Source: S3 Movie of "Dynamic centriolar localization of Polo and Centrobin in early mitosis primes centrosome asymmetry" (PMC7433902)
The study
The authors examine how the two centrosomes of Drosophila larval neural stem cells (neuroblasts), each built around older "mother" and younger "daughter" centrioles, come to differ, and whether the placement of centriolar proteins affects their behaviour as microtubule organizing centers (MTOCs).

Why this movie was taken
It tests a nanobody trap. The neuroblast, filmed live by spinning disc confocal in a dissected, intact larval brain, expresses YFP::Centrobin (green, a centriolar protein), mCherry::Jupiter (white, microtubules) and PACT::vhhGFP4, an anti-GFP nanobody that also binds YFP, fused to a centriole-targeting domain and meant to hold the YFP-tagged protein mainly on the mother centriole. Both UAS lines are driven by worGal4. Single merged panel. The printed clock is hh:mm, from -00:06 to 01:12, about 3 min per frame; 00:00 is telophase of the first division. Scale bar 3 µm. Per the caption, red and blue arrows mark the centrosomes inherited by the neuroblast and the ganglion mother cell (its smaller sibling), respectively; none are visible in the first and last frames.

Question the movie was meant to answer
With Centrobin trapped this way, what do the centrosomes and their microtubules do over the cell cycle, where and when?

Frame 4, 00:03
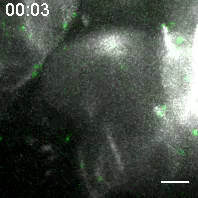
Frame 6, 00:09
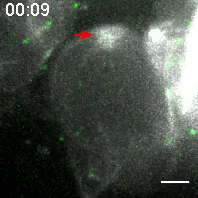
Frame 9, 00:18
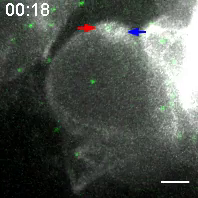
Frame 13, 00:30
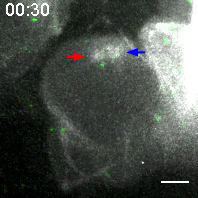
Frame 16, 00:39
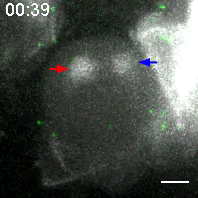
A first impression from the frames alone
A third Centrobin body without microtubules appears to approach the apical array and disappears as both asters show clear foci. Seen: a weak deep spot is present at 00:03, and a compact bright spot is seen deep in the cell at 00:12, 00:15, 00:18 and 00:24 with no Jupiter around it. A spot lies just beneath the array at 00:30 and 00:33. At 00:36 it is absent, while each of the two asters holds a distinct Centrobin focus. Inference: if these sightings are one body, it may be recaptured by the array. The two lobes already present at 00:30 make it a third body, such as an extra or disengaged centriole or an overexpression aggregate. The alternative matters for the study's reading: it could be the real partner centriole, first inactive and wandering and joining the apical array only late, with the early double patch having another origin. Gaps between sightings leave its identity uncertain.

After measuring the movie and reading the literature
A stray Centrobin speck, perhaps an aggregate
In one filmed fly neural stem cell, a bright Centrobin speck without microtubules is seen on and off for about half an hour beside two active centrosomes, but its capture by them is not shown, and it is most simply one of the Centrobin clumps the authors say this reporter forms.

The tests that would settle this cannot be run here: there is no second centriole marker, no z-stack, no faster imaging and no second cell of the genotype. What follows concerns one cell.

With Centrobin trapped, this neuroblast keeps its microtubule array at the apical pole, and from about 00:30 two asters resolve within it and go on to build a bipolar spindle. The first reader noticed a further Centrobin body, deep in the cell and bare of microtubules, that seemed to climb to the array and vanish.

The body is real. A compact spot stands at 41-93 grey levels in six of ten frames from 00:06 to 00:33, where the next interior peak is below 10, and without local microtubule excess. The paper's own YFP panel prints it at 00:15 (S4G). The 00:03 sighting is probably another spot.

It is likely a body besides the two asters. In both frames where two lobes are resolved and the spot is visible (00:30, 00:33), it lies more than 1 um from either. At 00:12 and 00:24 the array holds two green foci while the spot is present, one of each pair faint. This argues against the spot being the authors' partner centriole.

Approach and capture are not established. All eight sightings together do show a falling distance (p 0.01) and an ordered path (p 0.004). The six bright ones do not reach significance (p 0.07 and 0.22), the distance is flat from 00:12 to 00:24, and the array itself drops about 1.4 um between 00:27 and 00:30. The spot is already missing at 00:27, and interior spots return from 00:39, so absence at 00:36 need not mean fusion.

Its identity is inferred. The reporter is ubiquitin-promoter YFP::Centrobin, which the authors say tends to form aggregates; they star an aggregate in Fig 2D. A bright, bare speck fits. Against this, the untrapped control with the same reporter has fewer interior spots (2 of 23 frames vs 10 of 27, one cell each). An extra centriole remains possible: the Asl::GFP movie shows a real inactive mother centriole as a similar bare spot, and detached neuroblast centrosomes move fast. No third pole forms.

Conclusion: a real but probably ordinary feature, most likely an aggregate of a kind the authors acknowledge; not repeated in 5 other movies. One caution stays: at 00:27 in the published panel both clear Centrobin foci lie in the red box, one near the overlap with the blue, so in that frame Centrobin does not mark the two centrosomes cleanly.

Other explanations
1. Unrelated spots or centrioles of cells above or below, projected into the frame (about 15%). For: pUbq expression is not neuroblast-restricted (established knowledge); steps up to 3.1 um; bright-frame links no better than shuffled. Against: interior density lower than outside, one spot at a time, ordered path over all eight sightings. Needs z-planes: not available.

2. Extra or disengaged centriole in the neuroblast, including one recaptured at the array (about 14%). For: resembles the bare mother centriole of S4; last sightings 1.1-1.5 um from the left lobe; that lobe gains a strong Cnb focus at 00:36 as the spot goes. Against: no third aster or pole at mitosis; absent at 00:27 too; spots return later. Needs a centriole marker: not available.

3. The true partner centriole, inactive and joining late, so 'both active throughout' fails in this cell (about 8%). For: at 00:27 both clear Cnb foci lie in the red box, one near its overlap with the blue box, and the rest of the blue box is empty; the left lobe lacks a strong focus at 00:30-00:33. Against: two lobes with the spot outside both at 00:30 and 00:33; two array foci beside the spot at 00:12 and 00:24, though one of each pair is only about 21.

4. Noise or compression (about 3%): excluded for bright frames; possible at 00:03 and 00:21.

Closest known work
Nearest: PMC7433902 (source, opened): states that YFP::Cnb aggregates, shows a Cnb::EGFP aggregate, prints this spot without comment, and in S4 follows a real inactive mother centriole. Left as new: only the description of this one spot over time; its nature is untested.
PMC7870141 (TRIM37/Centrobin, eLife 2021, opened in passages): Centrobin overexpression gives aggregates in human cells that did not trigger extra centriolar assemblies. Differs: human cells, no interphase capture.
PMC10074082 (Spd2 and APC/C, EMBO Rep 2023, opened in passages): detached neuroblast centrosomes move freely and fast and are hard to track. Differs: Spd2 excess, real centrosomes.
PMC5823460 (PLP, PLoS Genet 2018, abstract only): premature disengagement and overduplication in Plp mutants, relevant to the extra-centriole rival.
Januschke 2011/2013 and Lerit & Rusan 2013 were seen only as citations.

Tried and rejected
Steady approach: carried by two weak early and two late sightings; flat at 00:12-00:24; the order-shuffle test passes for all eight sightings (p 0.004) but fails for the six bright ones (p 0.22), so it is neither shown nor excluded. Stage drift: phase correlation gave near-zero shifts, but fixed overlays and the bright neighbour may dominate it, so it is not used as proof. Permanent disappearance at 00:36: the spot is also missing at 00:27 and interior spots return. Artefact: rejected by S4G. Three Cnb foci at 00:30-00:33: array foci are only about 10-15, so the count there rests on microtubule lobes. Interior-density test: its ellipse misses the 00:15 spot, so the S3 count of 10 of 27 is slightly low.

